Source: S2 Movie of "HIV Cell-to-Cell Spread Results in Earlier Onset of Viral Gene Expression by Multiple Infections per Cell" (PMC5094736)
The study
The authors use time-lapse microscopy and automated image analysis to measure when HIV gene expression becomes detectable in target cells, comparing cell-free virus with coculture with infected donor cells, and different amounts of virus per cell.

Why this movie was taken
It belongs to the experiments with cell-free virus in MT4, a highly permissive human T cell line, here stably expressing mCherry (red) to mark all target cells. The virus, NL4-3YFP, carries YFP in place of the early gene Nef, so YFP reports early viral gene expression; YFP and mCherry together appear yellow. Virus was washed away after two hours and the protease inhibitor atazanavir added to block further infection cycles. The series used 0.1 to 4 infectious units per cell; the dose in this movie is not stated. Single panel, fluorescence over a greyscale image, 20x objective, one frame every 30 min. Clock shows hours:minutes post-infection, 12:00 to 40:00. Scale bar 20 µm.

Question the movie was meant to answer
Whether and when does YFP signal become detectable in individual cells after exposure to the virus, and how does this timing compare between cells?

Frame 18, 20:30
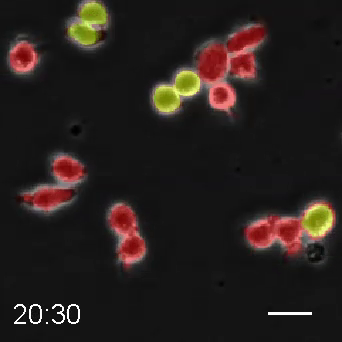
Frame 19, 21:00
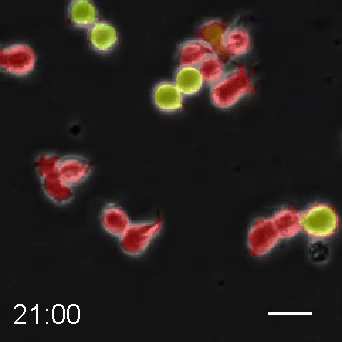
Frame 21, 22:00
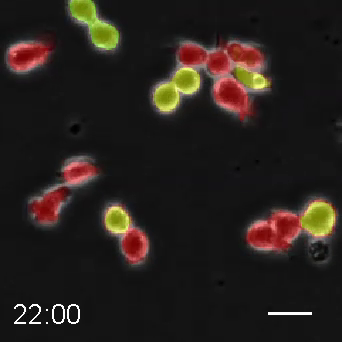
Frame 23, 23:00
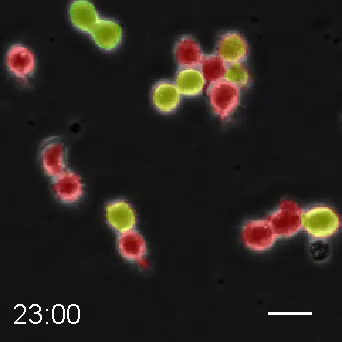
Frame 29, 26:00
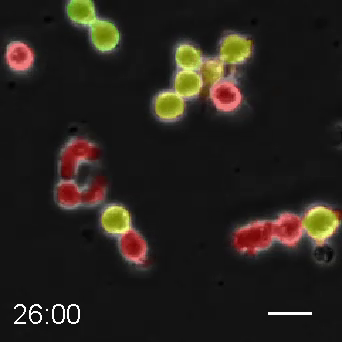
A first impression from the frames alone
Strongly expressing cells touch negative target cells for many hours without fusing. Frames: the right-hand positive cell touches YFP-negative cells for most of about 20 h, the 14:30 sisters touch for about 15 h before the second onset, and the last central starter borders bright cells for hours. YFP does not pass quickly and no syncytium is evident. Established: HIV Env on an infected cell can fuse it with CD4+ cells, MT-type lines can form syncytia, and protease inhibition does not block fusion by surface Env. Inference: Env may be low, fusion may be restrained at the contact (Gag or tetraspanins are candidates), CD4 may be downregulated on the partner if it is silently infected, or the contacts may be too loose.

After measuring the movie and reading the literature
Infected T cells touch neighbours without fusing
In one movie, three infected-neighbour groupings of T cells touched for hours without the viral reporter jumping across, which is the usual outcome already described for HIV-infected T cells.

An HIV-infected T cell displays Env and could merge with a CD4+ neighbour; soluble YFP would then spread and turn a red cell yellow in one step. There is no real fusion event in these movies to calibrate against, and no Env, CD4 or membrane label, so cause cannot be tested. Within that limit the observation holds: 0 of 3 contact groups show such a step.

In the right cluster a cell is YFP-positive from 19:30. Its border lies within 1.5 pixels of a negative cell in 33 of 42 frames, with one true separation at 28:30, and the partners never leave zero in 42 of 42 frames. The 14:30 sisters touch within 1.5 pixels in 28 of 29 frames from 21:30 to 35:30 with the partner at zero; it then rises slowly from about 36:00-36:30. The third case is weaker: the last central starter borders bright cells only intermittently, then rises from 29:00. One cell touching nobody rises comparably, so contact is not needed. A synthetic test shows that 5% of the donor's displayed green would have been seen, but 2% would not.

Some results cut the other way. The right-hand bright cell loses more than half its displayed green and half its area; neighbours gain none, so this is not transfer, but the cell may be unwell. Two partners do turn positive while touching bright cells. A small loss from a donor is hidden by the display cap.

In S1, one GFP-positive target touched a negative one for 11.5 h without sharing (24 of 24 frames). GFP there reports late expression, which weakens the idea that contact was simply too early for Env, though in another cell line. The source paper's Fig 1B shows a similar donor-target pair from 8 to 32 h, while S2 Fig implies that some fusion does occur, about 5% of final signal. Non-fusion in MT4 is not discussed in the passages read.

The nearest paper opened says most infected-uninfected contacts end without fusion (PMC3970140). Another says Gag, tetraspanins, ezrin and EWI-2 restrain Env, with Gag trapping ending only on Gag cleavage (PMC6950393). Atazanavir would therefore not be expected to relieve that restraint; this qualifies the first reader's premise and is inference. Two of the contacts also predate YFP, so simple clumping and sisterhood explain their existence.

The observation is true but ordinary. What is left as new is only the setting and the 14 to 20 h duration in two groups; a role for the drug is untested.

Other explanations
1. Too little surface Env. FOR: YFP is an early reporter (S1 Table), Env is late; no Env stain. AGAINST: contact lasts 14-20 h after onset; in S1 the GFP reporter is late and the pair still did not share it for 11.5 h. Contributor, about 0.25.
2. No tight membrane contact. FOR: apposition unresolved, one true separation (frame 34). AGAINST: adjacency <=1.5 px in 33/42 and 28/29 frames. Contributor, about 0.25.
3. Partner silently infected with low CD4. FOR: sister and central starter later turn positive. AGAINST: the right-hand partners stay negative to 40:00; a silent provirus would make little CD4-lowering protein and Nef is replaced. About 0.1.
4. Defective Env. AGAINST: cell-free stocks made by transfecting the molecular clone infect MT4; that no other envelope was added is inference. <0.03.
5. Later partner onset is slow leakage through a small pore. FOR: two partners turned on while touching bright cells; donor loss is hidden by the cap. AGAINST: 14 h at zero, slow rise, and one untouched cell rises comparably (n = 1). About 0.07.
6. Display scaling hides weak transfer. AGAINST: synthetic shares >=5% would show; <=2% would not. <0.05 for real mixing.

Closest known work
Nearest: PMC3970140 (passages opened): in most cases infected-uninfected contacts dissolve without fusion; tetraspanins block after hemifusion. Same outcome; different cells and a dye-based fusion assay.
PMC6950393 (opened): Gag, ezrin, tetraspanins and EWI-2 inhibit fusion at the synapse; Env trapped until Gag is cleaved. Gives mechanism; CEM-SS cells, not MT4.
PMC4690882 (opened): live imaging of small syncytia; also mentions a cell attached for about 12 h to one that turned positive without itself gaining signal.
PMC5289631 (opened): review; small syncytia contact lymphocytes without further fusion.
PMC3185721 (opened): review; conjugates persist at least two hours.
PMC5823155 (abstract only): Env-driven lymphocyte fusion measured, the opposite outcome.
Left as new: only the setting (MT4, Nef-replaced YFP virus, atazanavir) and the 14-20 h duration in two groups; no new principle.

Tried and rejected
Frame 47 (bright cell dims beside an enlarged partner) as fusion: partner stays 0.00, bright cell back at frame 48, so overlap or focus. Loss of green from the right-hand cell as transfer: neighbours gain nothing. Large objects as syncytia: present before any YFP. Later onset in touching cells as leakage: an untouched cell rises comparably. S1 purple patch at frame 49 as fusion: cells look separate again at frame 51, and the red core has no CTFR. No true fusion event found as a positive control; a synthetic mixing test was used instead. Searches found no MT4-specific live-imaging precedent, which is weak evidence of absence.

